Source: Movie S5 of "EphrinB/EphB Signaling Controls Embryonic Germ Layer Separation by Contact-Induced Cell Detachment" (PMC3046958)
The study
In the frog gastrula, mesoderm moves across the inner surface of the ectodermal blastocoel roof (BCR). The authors rebuild this boundary in vitro by placing tissue explants on dissected BCRs, film the live cells, and test the roles of membrane-bound ephrinB ligands and EphB receptors by knockdown, overexpression and soluble ligand.

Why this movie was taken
It belongs to a loss-of-function series comparing control and ephrinB- or EphB-depleted tissues. Here the mesoderm explant is wild type, and the BCR comes from embryos injected with a morpholino (MO) against ephrinB1. Membranes are labelled in different colours: mesoderm red (mCherry), BCR green (membrane GFP); some membranes look orange or yellow in the displayed frames. Live spinning disc confocal microscopy, 40x oil objective, single panel. The file opens with a text card, which is not data. No clock or scale bar is visible in the frames supplied, and the frame interval is not stated for this movie.

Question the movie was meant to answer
How do mesoderm and BCR cells behave towards each other at their boundary over time when ephrinB1 is depleted in the BCR?

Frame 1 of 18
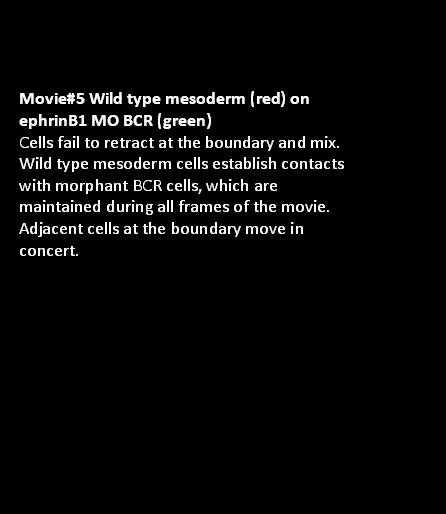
In the frog gastrula, mesoderm cells crawl over the inner surface of the blastocoel roof, the leading cells moving along a fibronectin matrix that roof cells assemble (PMC11360141), yet the two tissues touch without merging. Both carry cadherins that could join them, so something must keep undoing adhesion selectively at the interface. The candidate is contact signalling: ephrinB ligands on one cell bind EphB receptors on its neighbour, and in many systems this activates Rho-family GTPases and actomyosin, so that the touching membranes pull apart. Work on this boundary describes repeated attachment and detachment (PMC4172438), with cells free to re-adhere once the signal fades.

Here wild-type mesoderm, marked by membrane mCherry, sits on a roof marked by membrane GFP and depleted of ephrinB1. The mesoderm keeps its own ephrins and receptors, so the test is whether loss of one ligand on one side is enough to weaken repulsion. If it is, heterotypic contacts should persist and cells may intermingle; if other ephrins suffice, cycles of separation should continue.

No cells are visible yet, so the state of the boundary is unknown. The opening card gives the authors' reading (lasting contacts, mixing, concerted movement), which the coming frames must support on their own.

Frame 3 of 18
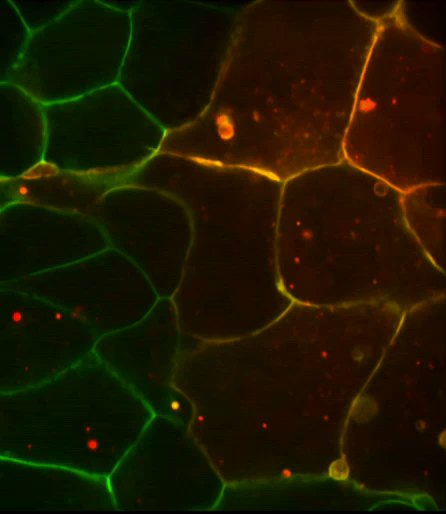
The mesoderm and the ephrinB1-depleted roof are already joined along most of their interface. Roof cells, with GFP-rich membranes, and mesoderm cells, with mCherry-rich membranes, share single thin contact lines and common vertices. That fits cadherin adhesion prevailing over repulsion, but normal cells also attach between separations, so one moment cannot show that the contacts last.

The interface is deeply interdigitated: one mesoderm cell tapers into a strip that runs on between two groups of roof cells and broadens into a vesicle-bearing area well inside the roof, with mesoderm-level mCherry throughout. A small, brighter mCherry-bearing profile is wedged at a roof cell junction beside it. Mesoderm thus already lies between roof cells, as mixing would predict, although the explant may simply have been placed that way. Hazy GFP membrane over the strip is probably a roof cell surface seen obliquely.

Contact is not perfect everywhere. Lower on the boundary, the mesodermal border bows around a small lens-shaped profile that holds a bright double-labelled granule; it could be a roof cell tip or a tiny pocket of local separation.

Both labels appear even in membranes deep within the mesoderm, so mixed signal alone cannot identify a heterotypic contact.

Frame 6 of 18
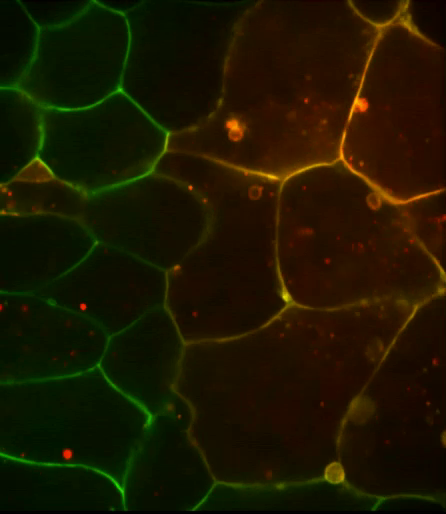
Ectoderm and mesoderm stay attached along most of the boundary while the cells rearrange, so adhesion is holding without freezing the contacts. No spreading cleft opens, which favours weakened repulsion, though without a known frame interval we cannot compare its duration with a normal attachment cycle.

At the middle of the boundary, cells exchange neighbours. A short junction between two roof cells shrinks to nothing by about frame 5, and the roof cell behind it gains a new direct contact with mesoderm by frame 6. Junctional actomyosin probably drives this remodelling. Just below, a forked, hazy meeting point between two mesoderm cells and the roof tightens into a clean three-way vertex.

Nearby, roof cells close across the mesodermal strip: its mCherry dims through frame 5, and hazy GFP membrane sharpens into a roof-roof contact. The far part does not withdraw with it, but stays among roof cells with mesoderm-level mCherry. The strip was therefore cut through by roof cells or left the focal plane, and mesoderm remains interposed in the roof. That is an intermingled arrangement, not evidence of active invasion.

The lens-shaped profile lower on the boundary persists.

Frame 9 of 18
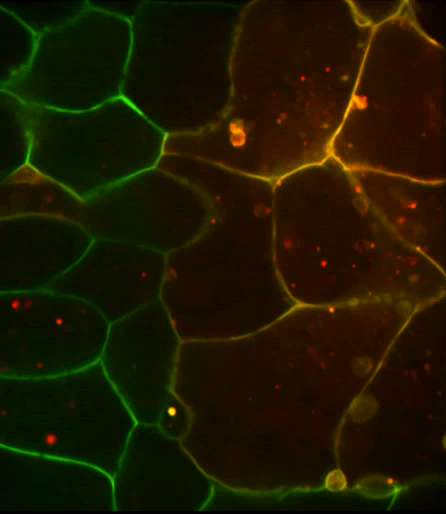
The heterotypic boundary stays adhesive and largely closed, while the clearest remodelling is now inside the wild-type mesoderm. Between two mesoderm cells behind the boundary, a long shared junction shortens to about a third of its length, most of it lost after frame 7, as a third mesoderm cell takes over the space between them. Its new border first appears diffuse, then more continuous, probably a sloping membrane moving into the focal plane. This looks like an unfinished neighbour exchange, plausibly driven by actomyosin; tissue tilt could contribute. It shows that the mesoderm remains motile, so the stable boundary does not reflect inert cells.

Along the interface, the roof cell that gained mesodermal contact extends it by about a third, so the new adhesion grows instead of being repelled. Its neighbour still bulges into the mesoderm without a cleft opening. The lens-shaped profile lower down persists and by frame 9 is fully outlined, with GFP-bearing membrane on its roof side and mesoderm on the other, its granule in place. It could be a cell tip or a tiny fluid pocket that has neither spread nor closed. The isolated mCherry-bearing mesoderm stays among the roof cells without advancing.

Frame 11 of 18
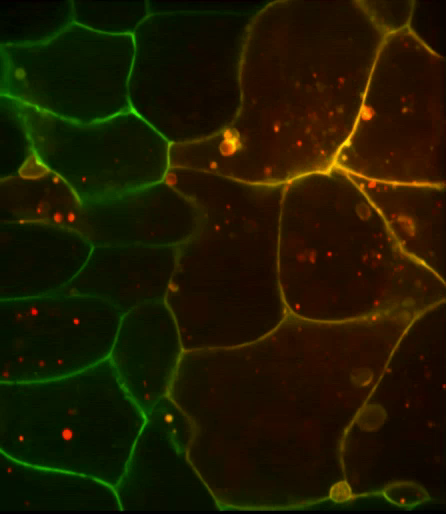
The heterotypic boundary adjusts its shape without coming apart, so ephrinB1-depleted roof cells and wild-type mesoderm can remodel their contact while still adhering. The roof cell that bulged into the mesoderm draws its tip back relative to its neighbours, yet mesoderm stays against it and no cleft opens. Its hazy edge suggests a sloping membrane, and the whole sample shifts at frame 11, so part of this retreat could be a change of focal plane. Changing cortical tension could flatten the bulge, but detachment is not what we see.

The lens-shaped profile lower on the boundary keeps its granule and its bowed mesodermal border, while the GFP-bearing wall on its roof side thickens and then breaks into fragments. Its outline flickers but the profile itself persists, as a cell tip or a stable local pocket would. Among the roof cells, the mCherry-bearing wedge rounds into a compact, outlined profile, more like a process in cross-section than an advancing cell, while the larger mesodermal area beside it is unchanged. Inside the mesoderm, the diffuse new border sharpens, while nearby junctions converge almost to one vertex, supporting continuing rearrangement.

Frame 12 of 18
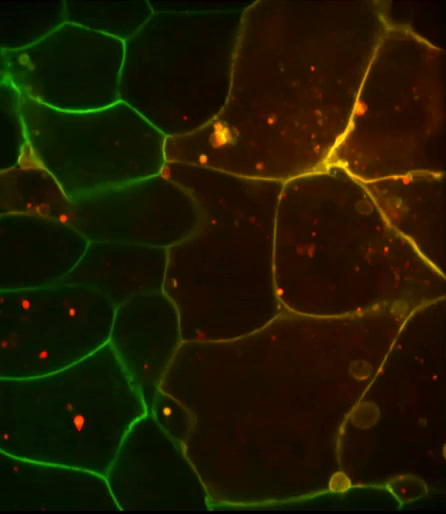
The wild-type mesoderm's neighbour exchange slips backward just behind the boundary. The junction that had almost vanished re-extends to about twice its frame 11 length, as the third mesoderm cell, wedged between its two owners, draws back its tip. This is the old contact returning, not a new one forming. Its membrane becomes brighter, thicker and kinked, as if surplus surface had folded while the junction was short; a pause in actomyosin tension would let it relax, although neither tension nor myosin is reported here. A tiny outlined pocket beside this vertex lies wholly within the mesoderm, so such pockets are not peculiar to the heterotypic interface.

Across the boundary, roof and mesoderm keep the same main contacts. They shift together, but so does the whole field, largely reversing the previous shift, so this is movement of the sample and says nothing about mechanical coupling.

Lower on the boundary, GFP-bearing membrane again closes off the lens-shaped profile, with mesodermal membrane on its far side. It may be a persistent cell tip or a small fluid pocket, so very local separation cannot be excluded. No cleft spreads from it, and the mesoderm among the roof cells does not advance.

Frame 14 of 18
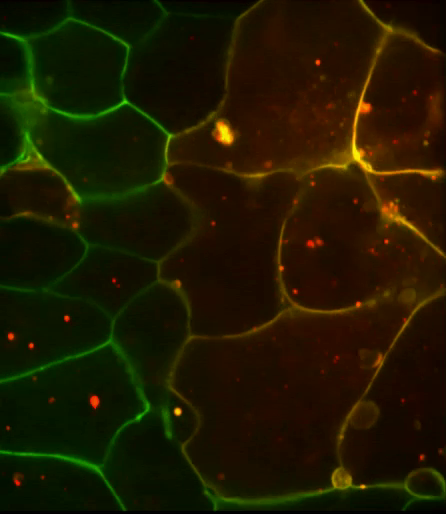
Roof cells are now trading places along the boundary without detaching from the mesoderm. Midway along it, the ephrinB1-depleted roof cell that gained mesodermal contact at frame 6 loses more than half of that contact, quickly by frame 13 and more slowly after. Its two roof neighbours, which had been parted by it, converge, and the lower one bulges outward, keeping mesoderm pressed against it. The contact is therefore shrinking along its length rather than peeling open, as expected if junctional tension acts while adhesion holds. The exchange is unfinished.

Inside the mesoderm, the junction that had re-extended shortens again and its kinked membrane smooths out, consistent with slack being pulled taut, but it stops at a short remnant. The cell next to the boundary gains ground along the flank of its neighbour.

The lens-shaped profile's GFP-bearing border breaks into a fragment again while its granule and mesodermal border stay, so focal-plane changes probably explain the flicker. At the lowest roof-mesoderm vertex, a small slit appears between GFP-bearing membrane and the mesodermal border. The mCherry-bearing wedge first draws out between roof cells, then flattens against the larger mesodermal area; it makes no lasting advance.

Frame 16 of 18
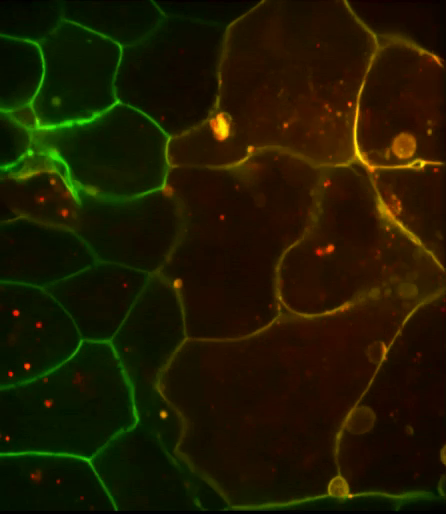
The ephrinB1-depleted roof cells now carry through their neighbour exchange while mesoderm stays attached there. The roof cell that was losing mesodermal contact is excluded from the interface: its last short contact shrinks to nearly a point by frame 15, and by frame 16 its two roof neighbours meet in front of it, apparently along a short, hazy junction. These are the two cells that touched before it reached the mesoderm around frame 6, so the earlier exchange has been undone. On its inner side, another short roof junction collapses to a four-way vertex and then reopens crosswise, giving this cell a new neighbour. Actomyosin probably drives both steps.

The lower boundary behaves differently. The slit at the lowest vertex widens into a lens at frame 15, and by frame 16 a faint GFP-bearing line runs beside the mesodermal border, where a single line had marked the contact until now. A roof cell tongue could be sliding in between, or the tissues could be starting to part; this is the first candidate for a growing separation.

Nearer the mCherry-bearing profiles, roof membranes become bright and folded. Folded roof membrane also occurs in ectoderm-only boundaries, so it does not by itself report repulsion. No mesoderm cell visibly enters the roof.

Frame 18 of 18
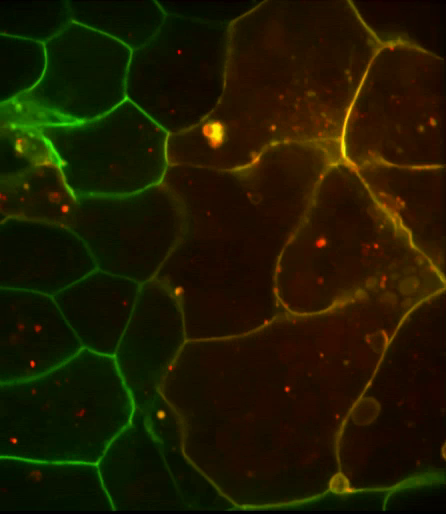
The wild-type mesoderm pushes its internal rearrangement further. One cell's broad tip narrows almost to a point as its contact with the upper mesoderm cell collapses, while the boundary-adjacent cell reaches along that front toward the next vertex. A hazy membrane sheet appears at this vertex by frame 17 and persists, probably a sloping contact being remodelled. Actomyosin tension is the likely driver.

Midway along the boundary, mesoderm remains attached to the ephrinB1-depleted roof. The excluded roof cell stays off the interface as the roof-roof junction in front of it roughly doubles in length, confirming a completed exchange.

Lower down, attachment is in doubt. The GFP-bearing line and the mesodermal border now diverge below the lens-shaped profile, leaving a strip that widens away from it and persists through frame 18. It could be roof cell pushing between lower roof and mesoderm, or a local cleft, meaning residual repulsion; the labels cannot decide.

Among roof cells, folded GFP-bearing membranes merge over the small mCherry-bearing wedge, but the mCherry-bearing area does not grow.

Overall, the movie supports lasting, remodelling contact along the middle boundary and an intermingled arrangement of mesoderm among roof cells present from the start, without active invasion. One possible late separation limits the claim that repulsion is lost.

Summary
In the gastrula, mesoderm must move across the blastocoel roof yet stay separate from it, through ephrin-Eph signalling that periodically overrides cadherin adhesion (PMC4172438). Here, wild-type mesoderm meets a roof depleted of ephrinB1. The frame interval is unknown, so times are frame numbers.

The tissues were already closely joined by frame 3, and mesoderm already reached between roof cells. By frame 6, roof cells had closed across that strip, leaving mCherry-bearing mesoderm among them to frame 18. The cells kept rearranging. A roof-roof junction collapsed at frame 5, and the roof cell behind it gained mesodermal contact by frame 6, extended it, then lost it from frames 12 to 16 as the original two neighbours met again in front of it. Within the mesoderm, a long junction shrank by frame 11, sprang back at frame 12 and shortened again to a lasting remnant; next to it, a cell tip narrowed by frame 18. Actomyosin tension probably drove these exchanges. From frame 16, a strip opened beside the lower boundary.

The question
The movie answers partly. Along the middle boundary, ephrinB1-depleted roof cells and mesoderm stay attached from frames 3 to 18. The junction between two mesoderm cells that ends there holds its place on one roof cell, whereas mesoderm in the authors' control film (Movie S3) slides along the roof, and wild-type boundaries (Movie S1) open gaps with wrinkled, fibre-bearing membranes. This supports weakened repulsion. But the control also stays closed for several frames at a time, and lower down the roof and mesodermal membranes part in frames 16-18, so local separation is not excluded. The joint movement at frame 12 is a shift of the whole field.

Mesoderm lies among roof cells, but was there from the start and does not spread, so mixing by active invasion is not shown. Other work found that ephrinB1 depletion in ectoderm blocks separation and is rescued by ephrinB1 but not efficiently by ephrinB3 (PMC4172438); this movie alone has no rescue.

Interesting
First, one roof cell enters the boundary and later leaves it, returning its neighbours to their first pairing. Roof cells may intercalate reversibly along a persistent heterotypic contact, under fluctuating junctional tension. I am sure of the exchange, less of its cause. Myosin imaging and laser cuts, compared with control roofs, would test this.

Second, a lens-shaped profile with a bright granule persists at the lower interface from frame 3 to 18, and the strip appears below it from frame 16. These could be fluid, meaning residual repulsion, or a roof cell tongue. A small pocket within the mesoderm shows that such profiles are not unique to the boundary. Confidence in either reading is low; z-stacks with a fluid-phase dye would distinguish them.

Third, rounded, membrane-outlined bodies persist along mesodermal junctions, and several cluster at one mesodermal corner by frame 18. They may be blebs, or endocytic vesicles removing surplus membrane as junctions shrink. I am sure of the bodies, unsure of their nature. Extracellular dye uptake, z-stacks and dynamin inhibition would help.

